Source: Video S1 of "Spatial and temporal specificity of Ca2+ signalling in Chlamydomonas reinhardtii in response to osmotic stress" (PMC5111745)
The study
The authors load single Chlamydomonas cells with calcium dyes, switch the perfusion from assay buffer to salty or very dilute solutions, and image calcium in the cell body and flagella.

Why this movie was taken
It shows one cell of the cell wall-deficient strain cw15 given 120 mM NaCl. Cells were loaded biolistically with Oregon Green-BAPTA dextran (calcium-responsive, cytosolic) and the reference dye Texas Red dextran, and imaged by epifluorescence with a ×100 objective. There is a single pseudocoloured panel in which colour indicates change in cytosolic calcium; for such images the methods describe dividing each Oregon Green frame by a rolling median of 20 frames. No colour key or scale bar is evident; cells of this species are about 5–10 µm across. The apical region of the cell is at the top right. Frames are 300 ms apart, played at 10 frames per second. The printed clock runs from -10.1 s to 19.6 s; zero is presumably the NaCl switch, though this is not stated.

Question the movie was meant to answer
Does cytosolic calcium change after NaCl is added, and if so, when, where in the cell and for how long?

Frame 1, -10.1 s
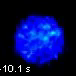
This is a single Chlamydomonas cell from a wall-deficient strain, so little more than its plasma membrane separates the cytosol from the medium. Two flagella and the contractile vacuoles, which expel excess water in dilute medium, lie at the apex; a cup-shaped chloroplast fills much of the basal end. None of these can be resolved here. In eukaryotic cells generally, pumps and exchangers hold resting cytosolic calcium near 100 nM, far below the level outside or in stores, so opening channels briefly can produce a fast, local signal. Adding 120 mM NaCl should draw water out and also expose the cell to sodium, and the experiment asks whether the cell answers with calcium, and where the signal starts.

Ten seconds before clock zero, presumably before the salt arrives, the cell appears to be at rest: Oregon Green-BAPTA reports a low, nearly even signal through the cell body. A few small patches in the centre and toward the apex sit slightly higher. They may be minor calcium fluctuations, but noise is as likely in one frame, because the ratio to a rolling median shows departures from recent signal rather than absolute calcium. The patches therefore do not yet establish a standing apical gradient.

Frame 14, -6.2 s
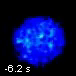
The cell is still at rest, with its calcium pumps and exchangers probably balancing any leak into the cytosol, and no calcium wave or sustained rise has begun. The Oregon Green-BAPTA signal stays low, and its small patches rearrange within about 0.6 s without growing or spreading to neighbouring cytosol. From about -9.8 to -7.7 s the apical half runs higher than the basal half, but this fades by -6.8 s, and the patches at -6.2 s are scattered across the middle of the cell and its flank. Dividing by each pixel's own median would largely cancel a standing apical gradient in calcium, so its absence here does not rule one out.

The two-second apical excess could be a minor local influx or release, but noise or slight cell movement, which would upset the ratio to each pixel's median, explains it as well. This flicker sets the baseline: a real salt response should exceed it, last over successive frames, and start or spread coherently.

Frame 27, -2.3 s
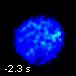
The cell has still not begun a clear calcium response, and its resting cytosolic calcium is probably still held low by export. Oregon Green-BAPTA reports patches that shift among the centre, apical side and flanks. A patch near the apex at -4.4 s is gone by -3.8 s, and at -2.9 s a slightly raised central area forms, but it breaks up by -2.3 s rather than spreading as a wave.

At -2.3 s one patch on the flank, near the apical side, stands out about as strongly as the one at -4.4 s. A short opening of plasma-membrane or store channels could raise calcium locally like this, but one frame cannot separate that from noise or slight movement; a true onset should persist or spread there. The cell body has not visibly shrunk, so there is no sign yet of salt drawing water out.

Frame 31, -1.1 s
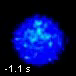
The cell is still at rest, and the possible release or influx site at the flank near the apex did not become a calcium wave. Raised Oregon Green-BAPTA signal stays on that side until -1.7 s, shifting inward rather than widening, and by -1.4 s it has dispersed into weak patches. At -1.1 s a new cluster lies in the centre and beside the apical region, only slightly stronger than the flank patch was, while most of the basal cytosol stays low.

Lasting about three frames, the flank patch could have been a small, real calcium event cleared by pumps and buffers. However, in cytosol generally, calcium diffuses a few micrometres in 0.3 s, so a substantial rise in so small a cell should blur outward. Small patches that jump between sites therefore fit noise or slight movement better. The central cluster has not yet lasted beyond one frame, and the cell body shows no clear shrinkage.

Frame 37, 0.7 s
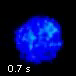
The cell passes clock zero without a clear calcium response. If zero marks the NaCl switch, salt may only just be reaching the membrane, because perfusion must first replace the buffer around the cell. The central cluster from -1.1 s has broken up by -0.5 s, and Oregon Green-BAPTA patches keep changing place between frames, none stronger than those before zero.

At 0.7 s a broader patch lies at the apex, beneath where the flagella and contractile vacuoles should be. Calcium entering there through salt- or tension-sensitive channels could produce it, but it is no stronger than the earlier flicker, and at 0.4 s the raised signal lay elsewhere in the upper half and centre. It is therefore a candidate onset only, to be tested by whether it persists and spreads toward the base, where the signal remains low.

The cell body also moves: from -0.8 to 0.1 s it sits about 3–4% of its length nearer its basal side, and by 0.7 s it is back, which could by itself brighten apical pixels. Its outline at 0.7 s is slightly smaller than in any frame before zero, mainly across the flanks, but a single frame of dimmer margins does not establish osmotic water loss.

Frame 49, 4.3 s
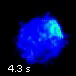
The cell now begins a calcium response at its apex, probably as calcium channels open there in answer to the salt. It comes in two steps. The apical patch from 0.7 s strengthens by 1.3 s, extends toward the cell centre by 1.9 s, and for those four frames exceeds any patch before zero. It then fades by 2.5 s. Pumps and buffers clearing a small first rise could explain this, but the basal end dims too from 2.5 to 4.0 s and the flicker flattens everywhere. That suggests the median reference rose, as it would if its window also looks forward in time, so the fade cannot be read as clearance alone.

Weak apical patches remain through 4.0 s. By 4.3 s Oregon Green-BAPTA reports the strongest rise so far, pressed against the apical membrane, while the basal cytosol stays low. That position suggests influx through the apical plasma membrane, but release from stores just beneath it would look similar. Cell movement could brighten an edge in this ratio, yet the cell moves apically by no more than about 2% of its length here and the neighbouring flank stays low, which makes that less likely. Whether the rise becomes a wave is still open. The cell has not clearly shrunk.

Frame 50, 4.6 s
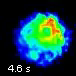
The apical calcium rise now becomes a cell-wide response: within a single 0.3 s frame, calcium climbs through most of the cytosol. Oregon Green-BAPTA reports the largest rise in the apical half, far above the 4.3 s patch, a moderate rise through the centre, and the least at the basal end, parts of which stay near rest. This gradient fits a wave moving from apex to base, although its front was not caught between frames. Cell movement could not raise nearly the whole cell.

Diffusion can cross a few micrometres in 0.3 s, but alone it would dilute the apical source. Calcium instead rose there too, so channels probably stayed open or more were recruited, perhaps with calcium-triggered release from stores; the genome encodes TRP, OSCA-type and IP3-receptor-like channels (PMC8318260). The apical rim is almost as high as the cytosol just inside it, which leaves influx and release unresolved. The strongest signal curves around a small round spot of lower signal, about midway between centre and apex, probably an organelle with little free calcium or adding calcium-insensitive light. The chloroplast may mute the basal signal in the same way. The cell has not clearly shrunk.

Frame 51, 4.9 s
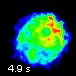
The calcium rise now fills in the basal end while the apex stops climbing, so the wave is completing its passage about 0.6 s after the strong apical onset. Oregon Green-BAPTA reports more calcium along the basal margin and flank, while the strongest apical zone contracts into separate spots and the centre becomes broadly raised. This flatter gradient suggests that apical entry or release is slowing as calcium spreads inward, though the apex still leads.

Crossing a 5–10 µm cell within 0.6 s means at least roughly 8–17 µm/s, and perhaps faster, because the basal end had already made about a third of its rise by 4.6 s. Buffered diffusion from a strong source could nearly manage the lower figure, so relayed release is possible but not required. One basal patch strengthens in place, with lower signal around it, which hints at local release, or at cytosol between chloroplast lobes; the chloroplast of this species has a cleft and many holes (PMC11698768). The low round spot in the apical half also stays in place. The cell seems fuller because its margins brightened; it has not visibly shrunk.

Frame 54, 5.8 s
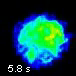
The cell has passed its calcium peak and begun recovering, as removal of calcium from the cytosol now outpaces its supply. The strongest apical zone has shrunk to a few small spots by 5.2 s, and calcium then falls steadily through the apical half and centre, by roughly a similar step in each frame. The basal end barely changes until 5.5 s and falls clearly only by 5.8 s. Calcium still spreading from the apex may have balanced removal there at first, but the later fall everywhere points to net removal, probably by pumps and exchangers at the plasma membrane and internal stores. Because the pulse is already filling much of a 20-frame window, the reference may be rising and exaggerate this decline somewhat.

Oregon Green-BAPTA still reports a raised zone between apex and centre, so some influx or release may continue there. The low round spot within that zone stays in place, fitting a calcium-poor compartment or an organelle adding insensitive light. The basal patch also persists, favouring a fixed structural feature, though sustained local release remains possible. Basal margins recede mainly as their signal fades; shrinkage is not established.

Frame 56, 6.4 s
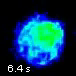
The cell keeps clearing calcium, and the cytosol near its surface and at the basal end now falls ahead of the interior. Oregon Green-BAPTA reports only one small stronger spot inside the apical half at 6.1 s, gone by 6.4 s, leaving a moderate rise between apex and centre. The basal end and far flank return toward rest in patches, about 1.8 s after the cell-wide rise.

The remaining calcium is now highest some way inside the apical edge. Strong continuing influx should keep that edge highest, as at 4.3 s, so entry there has probably slowed or stopped while plasma-membrane pumps export calcium. Background light diluting the signal at thin margins could exaggerate this. The slower interior could be the nucleus, which dextran dyes can enter and which clears slowly in other cells, but it is not identifiable here.

The basal patch has shrunk and faded with its surroundings, arguing against sustained release there. Shrinkage remains unestablished.

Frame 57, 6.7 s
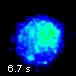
The cell continues to clear calcium, and recovery remains uneven: the far flank and most of the basal end approach rest while the apical interior lags. Oregon Green-BAPTA reports a fall there too, with the strongest signal reduced to one small spot, but a rounded zone stays moderately raised. No new apical-edge rise appears, so renewed strong entry is unlikely.

Geometry may explain the lag. In Chlamydomonas the chloroplast leaves only a thin cytosolic layer beneath much of the plasma membrane, where pumps would empty a small volume quickly, while the deeper cytosol inside it would drain more slowly. The nucleus could also contribute, and neither is resolved here.

The basal patch is still visible within about half a micrometre of where it stood during the wave, well above its surroundings but fading. Its persistence in one place supports a pocket of cytosol between chloroplast lobes over random flicker. The apical signal draws inward, but the faint cell outline barely changes, so shrinkage is still unproven.

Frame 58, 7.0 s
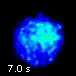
The cell's deeper cytosol now catches up in the recovery. Oregon Green-BAPTA reports a clear fall through the apical interior, where the last small strong spot has gone, while most of the basal end sits near rest about 2.4 s after the cell-wide rise. No neighbouring region gains what the interior loses, so calcium is being removed from the cytosol rather than just spreading through it, probably by pumps at the plasma membrane and stores.

The rounded zone of lagging calcium has become irregular, with extensions toward the base and the apical flank. A single compartment such as the nucleus should keep a smoother outline, so this slightly favours cytosol draining around organelles, although noise matters more as the signal weakens. The basal patch has faded almost to its surroundings after lasting about two seconds, as expected of a pocket that filled and emptied with the wave. Weak spots at the apical margin are too faint to indicate renewed entry, and the cell has not measurably shrunk.

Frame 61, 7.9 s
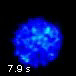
The cell has almost finished clearing its calcium, about 3.6 s after the strong apical onset. Oregon Green-BAPTA reports the apical interior still broadly raised at 7.3 s. By 7.6 s the stronger signal has narrowed to a strip inside the apex, with a weaker rise beside it, and at 7.9 s only patches no larger than the flicker before clock zero remain. Because this last reservoir fades without a rise spreading elsewhere, removal by pumps and exchangers remains the best explanation. If the salt is still present, as is likely, the apical channels have probably closed or inactivated, leaving a pulse rather than a sustained rise.

The cell body also appears to shift toward its basal side by about 7% of its length between 7.0 and 7.9 s: the apical margin dims and recedes while the basal margin extends outward. The two margins move the same way, so this is displacement rather than shrinkage, and the small basal-margin patches at 7.6 and 7.9 s are probably cytosol moving into formerly dark ground. The apical interior stayed raised for about half the 20-frame median window, so the median itself may have risen, making recovery look faster and more complete than it was.

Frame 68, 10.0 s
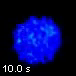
The cell finishes its calcium pulse and sits at its apparent resting signal throughout. Oregon Green-BAPTA reports a broad, faint zone through the apical interior at 8.2 and 8.5 s, but it is no higher than the same zone was before clock zero, and by 10.0 s only faint patches near the apex and centre remain. Removal has probably caught up with any remaining supply. The apical half even reads below its earlier rest at first, as expected if the reference median still contains part of the pulse, so a small lasting elevation could be hidden.

The cell body stays displaced toward its basal side at 8–9 s and is moving back by 10.0 s. During this time the whole apical margin is dim and the basal margin bright. The patch beside the basal flank that holds its place from 7.9 to about 9.1 s lies in that bright margin and fades as the cell returns, so edge movement explains it better than local calcium release. No second wave follows. The length and width vary little, so shrinkage is not established.

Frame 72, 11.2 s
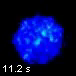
The cell stays near its apparent resting calcium, with no second wave. From 10.3 to 11.2 s, Oregon Green-BAPTA reports patches concentrated in the apical half and centre while most of the basal end remains low. They change place between frames, and the stronger central spots at 11.2 s have not yet lasted. The apical bias is no larger than it was on average before clock zero, so it looks like the cell's ordinary pattern in this display rather than continuing entry.

The apical half regains its pre-zero level over this second, probably because the pulse has left the median window and the cell has moved back, not because calcium is rising again. A weak leak balanced by pumps and exchangers would not be visible. The basal-margin patches at 10.3 and 11.2 s are separated by frames with little signal there, so they give no evidence of sustained release. The cell has returned to its former position by 11.2 s with its length unchanged, which gives no sign of water loss.

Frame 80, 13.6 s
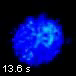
The cell remains at its apparent resting calcium, with the same mild apical-to-central bias it showed before clock zero. From 11.5 to 13.6 s, Oregon Green-BAPTA reports a brighter zone running from inside the apex to the centre while most of the basal end stays low. Its level, its contrast with the base and the persistence of its pattern from frame to frame all match the pre-zero period, so a new or residual elevation is not shown.

A weak, steady rise would be divided out by the 20-frame median, so absolute calcium could still be somewhat higher than at the start. What can be said is that the cell launches no new change fast or large enough to stand out, as expected if its channels have closed or inactivated and pumps hold the balance.

Patches at the far flank last from 12.1 to 12.7 s, and a cluster near the basal flank at 13.6 s was absent at 13.3 s. Neither spreads, so no second wave is established, nor is shrinkage.

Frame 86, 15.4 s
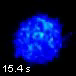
The cell shows one brief, weak rise that stands slightly above its resting flicker, far below the first wave. Oregon Green-BAPTA reports the apical-to-central zone strengthening from 14.5 s into a continuous band at 14.8 s, with smaller rises toward the far and basal flanks. It is weaker at 15.1 s, and by 15.4 s the signal is back in the range seen before clock zero, with separate spots between apex and centre. No front crosses the cell, and much of the basal end stays low.

A small fresh influx or store release near the apex, quickly contained by pumps and buffers, could produce this. However, it lasts only two or three frames, it is about as strong as the small apical rise near 1.3 s, and the average of the whole cell also lifts slightly, so a change of focus or illumination, or slight movement, is a real alternative.

A basal-flank site weakens by 14.5 s, intensifies at 14.8 and 15.1 s, then disperses. Its timing follows the rest of the cell, which does not single it out as a release site. The varying outline shows no sustained shrinkage.

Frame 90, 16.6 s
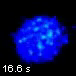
The cell returns to its apparent resting calcium after the brief rise at 14.8 s, and no wave follows. Oregon Green-BAPTA reports a broad but faint apical-to-central zone at 15.7 and 16.0 s. By 16.3 s it is patchier, and at 16.6 s it consists of separate spots, with one patch reaching toward the base while most basal cytosol stays low. The zone's level lies within, and mostly below, its average before clock zero, so there is no evidence that the small input continues.

That quick return fits pumps and buffers removing a small amount of calcium, or an imaging fluctuation that has ended. A steady, weak elevation could persist unseen, because the 20-frame median would follow it.

A spot near the flank recurs between 16.0 and 16.6 s, shifting without spreading; noise or slight movement is enough to explain it. The flank bulge at 16.6 s has lasted only one frame, so neither swelling nor shrinkage is established.

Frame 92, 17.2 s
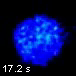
The cell stays at its apparent resting calcium, although the faint signal reaches somewhat further into the basal half. At 16.9 s, Oregon Green-BAPTA reports a dim, broken zone between apex and centre; by 17.2 s this zone is broader and continues from the centre toward the base. No front travels from the apex, and the cytosol along one flank and part of the basal margin stays low.

The basal-side signal is no stronger than basal patches seen before clock zero, and its peak moves between frames, so it need not mean calcium entering or being released there. Noise and slight movement shape the individual spots: a sharp one between centre and flank at 16.9 s is gone one frame later, and the spot near the far flank varies in place and strength.

The flank bulge at 16.6 s has receded, so it was not swelling, and the cell has not clearly shrunk.

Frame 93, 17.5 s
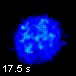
The cell is still at its apparent resting calcium, and one patch in the basal half is the most noticeable feature of the moment. Oregon Green-BAPTA reports this patch contracting and strengthening slightly while the signal linking it to the centre at 17.2 s breaks up. It is about as strong as basal patches seen before clock zero. Calcium free to diffuse should blur out of so small an area within a frame or two, so the sharp patch fits noise or slight movement at least as well as local release.

The apical-to-central zone is patchy and no higher than before zero, and a sharp spot on the apical side vanishes within one frame, as noise would. The far-flank spot also shifts, so it gives no support for a fixed release site. No front crosses the cell. The body looks slightly narrower, but in one frame this does not establish water loss.

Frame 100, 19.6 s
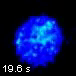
The cell stays at its apparent resting calcium almost to the end, and in the last frame it shows a rise that may be a small fresh input. Oregon Green-BAPTA reports the apical-to-central zone slightly stronger at 18.1 s, weaker and broken by 19.0 s, broader at 19.3 s, then strengthened at 19.6 s from beneath the apex to the centre, a little above anything there before clock zero. Weak influx or store release could produce this, but it has lasted one frame, the whole-cell signal lifts slightly as well, and the reference is least certain at the end of a recording, so a second wave is not established.

The basal-side patch shifts toward the margin, fades by 19.0 s and reappears elsewhere, and the flank spot wanders too, so neither marks a fixed release site.

Overall, the cell answers presumed salt arrival with an apical rise and a cell-wide pulse largely cleared in about four seconds, then returns to flicker like that before zero, broken by brief weak rises at 14.8 and 19.6 s. The cell has not measurably shrunk, so water loss remains unproven here.

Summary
A resting Chlamydomonas cell probably holds cytosolic calcium low with pumps and exchangers, so opening channels briefly can send a fast signal. From -10.1 s to about clock zero, this cell shows only small shifting patches of Oregon Green-BAPTA signal, with a mild apical bias. A weak apical rise appears at 0.7 s, exceeds all earlier patches from 1.0 to 1.9 s and fades by 2.5 s. At 4.3 s calcium rises strongly against the apical membrane. It spreads through most of the cytosol by 4.6 s and fills in the basal end by 4.9 s, so it crosses the cell within 0.6 s. The apical peak is falling by 5.2 s and declines steadily. The thin margins and basal end reach their half-fall about one frame before the deeper apical cytosol, and every region is within its pre-zero range by 7.9 s. The cell body then shifts briefly toward its basal side and returns by about 11 s. The later signal matches the flicker before zero, apart from brief weak rises at 14.8–15.1 s and in the last frame. The likely sequence is channel opening near the apex, spread by diffusion with or without relayed release, then removal. The cell does not measurably shrink.

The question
Yes, cytosolic calcium changes after clock zero. The strong rise begins at the apex at 4.3 s, becomes cell-wide by 4.6 s and reaches the basal end by 4.9 s. It is mostly cleared about 3.6 s after onset, and no sustained later elevation can be shown. The movie answers when, where and how long clearly for the main pulse in this one cell, but only partly overall. Zero is only presumably the NaCl switch, so latency is uncertain. There is no buffer-switch control or replicate here, so salt as the cause is inferred, although other work reports salt-induced cytosolic calcium rises and cell shrinkage in this species (PMC12050392). The rolling-median ratio gives relative change and hides slow elevations. The dimming of the whole cell at 2.5–4.0 s suggests its window also looks forward, so signal just before and after the pulse is understated. Influx and store release cannot be separated.

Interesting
First, a weak apical rise at 1.0–1.9 s precedes the strong one. It could be a subthreshold input that primes the same site. Confidence is low to moderate: it exceeds pre-zero flicker for four frames, but the cell had just moved and a patch as strong recurs at 14.8 s. Faster imaging of many cells, with buffer-only switches and a tracer dye to time salt arrival, would test it.

Second, calcium in the deeper apical half clears slightly after the margins and basal end (6.1–7.6 s; see 6.7 s), and a basal patch and a low round apical spot keep their places during the pulse. This could reflect thin cytosol around the chloroplast emptying quickly, pockets between its lobes, or slow clearance from the nucleus. Confidence is low to moderate in so short a lag and low in its cause. Confocal imaging with nuclear and chloroplast markers, and a fixed-baseline ratio to Texas Red, would help.

Third, the cell body shifts by about 7% of its length toward its basal side as the pulse ends (7.3–9.7 s). A change in flagellar activity after the calcium pulse could cause it, but so could perfusion flow, and a smaller shift occurs just before zero. Confidence is moderate in the shift, since the median could exaggerate it at the edges, and low in its cause. Bright-field imaging of the flagella alongside the calcium dye would separate these.

